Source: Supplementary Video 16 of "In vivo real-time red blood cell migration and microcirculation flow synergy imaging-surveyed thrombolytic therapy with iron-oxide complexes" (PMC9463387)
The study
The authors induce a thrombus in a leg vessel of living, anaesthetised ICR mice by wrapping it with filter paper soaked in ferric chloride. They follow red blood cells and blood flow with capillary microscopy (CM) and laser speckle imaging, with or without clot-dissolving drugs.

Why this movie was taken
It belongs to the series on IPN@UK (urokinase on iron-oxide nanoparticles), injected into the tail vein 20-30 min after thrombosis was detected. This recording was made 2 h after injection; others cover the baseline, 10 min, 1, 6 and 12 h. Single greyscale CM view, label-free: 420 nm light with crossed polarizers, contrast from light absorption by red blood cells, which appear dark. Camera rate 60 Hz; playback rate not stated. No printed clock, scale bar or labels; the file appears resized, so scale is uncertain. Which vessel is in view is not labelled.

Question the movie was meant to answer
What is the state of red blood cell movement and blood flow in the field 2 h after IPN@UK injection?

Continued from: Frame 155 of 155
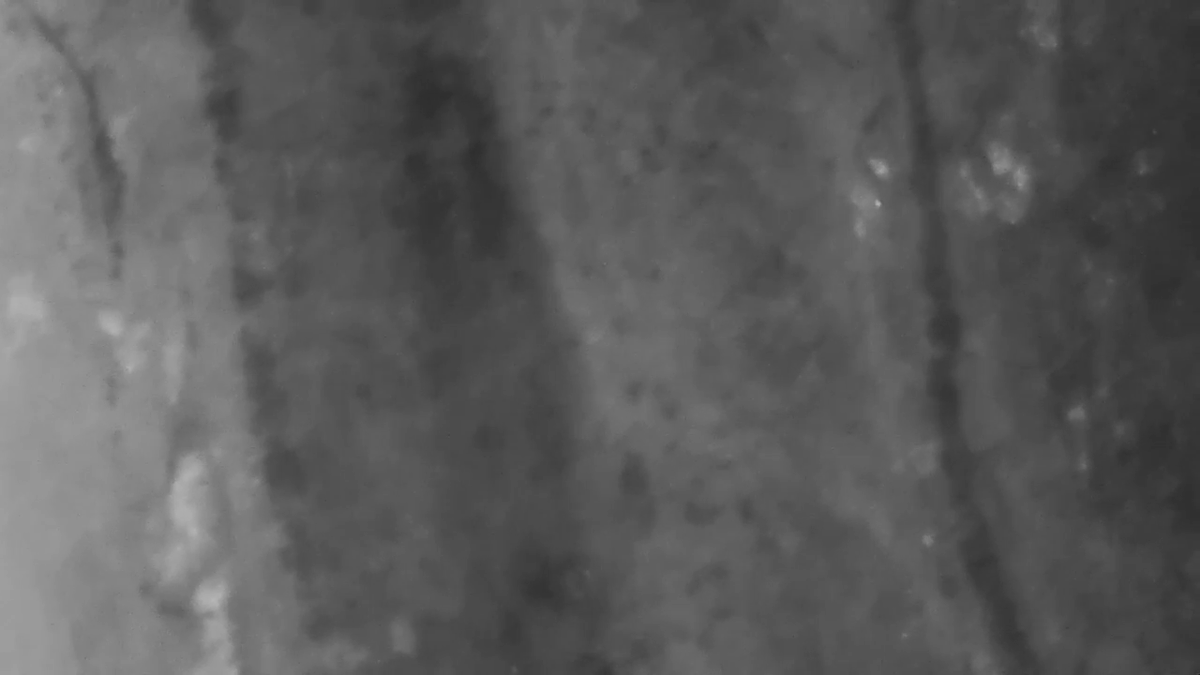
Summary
Haemoglobin absorbs 420 nm light, so red cells mark the blood-filled vessels. In the treatment, urokinase activates plasmin, which cuts the fibrin holding a clot; this movie does not show that chemistry. In a recording labelled two hours after injection, a narrow vessel holds an unbroken red-cell column, while a broad, probably larger vessel or neighbouring pair absorbs unevenly.

Assuming 60 frames per second, the recording lasts about 2.6 s. The tissue moves toward the narrow vessel's side until about 0.9 s (frame 53), then swings back and slides along the vessels until about 1.3 s (frame 77). It shifts sideways again until about 1.9 s (frame 114), then partly returns with more lengthwise movement by the end. It finishes about two narrow-vessel widths sideways and more than four lengthwise from its start, without a clear rhythm. Breathing, muscle twitches or transmitted pulses could contribute, but a displacement that does not return fits a shift of the leg under the camera at least as well. Throughout, the narrow vessel's bulge, the broad band's edge clumps and the interrupted line move with neighbouring tissue. No red-cell transport, calibre change or clot breakup is visible.

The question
The movie answers partly. Red cells fill the narrow vessel and probably much of the broad band, but none can be seen moving relative to the tissue. Once tissue motion is removed, the fine pattern along the narrow vessel stays in place to within a few per cent of its width from first frame to last, including the calmest stretches (frames 39 to 47, 97 to 105 and 138 to 146). In the baseline clip of the same treatment group, dark runs of red cells do stream along a thin vessel and the same comparison reveals them, although that field is a different one. This favours local stasis, but only if the fixed features are red cells and not overlying tissue; a uniform column could still hide flow. Complete reperfusion, persistent blockage and a drug effect remain unproven, and the treated vessel is not identified.

The time point is also uncertain. The clip labelled 6 h contains the first 82 frames of this one, preceded by 42 others, so the two files come from one recording and cannot be compared as separate stages of treatment.

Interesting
The narrow vessel keeps a bead with a slight waist, clearest around frame 123. A local wall widening, contractile narrowing or adherent cells could produce it. I am confident that it stays in place, but unsure of its cause. Wall and smooth-muscle labels, with a vasodilator, would help separate these.

The broad band absorbs most strongly on one side, and a paler stretch interrupts that side even in frame 1, so it did not form during the movie. The lower part of the dark side brightens mainly as the tissue slides lengthwise; uneven lighting of the field explains most of that, so it is not good evidence of clearing. Residual clot, uneven red-cell packing or changing vessel depth could explain the standing pattern; I have low confidence in any one. Fibrin and platelet labels with depth-resolved imaging would test them.

The thin line beyond the band keeps its breaks throughout, and its curved upper part comes into view as the tissue slides. It may be a small vessel with stalled red cells and plasma gaps, though dips out of focus are possible. Broken red-cell runs also appear in the baseline clip, so gaps alone do not mean blockage. I am moderately confident that it is a vessel and less so that it is stalled. A plasma dye with labelled red cells, tracked after motion correction, would test this.

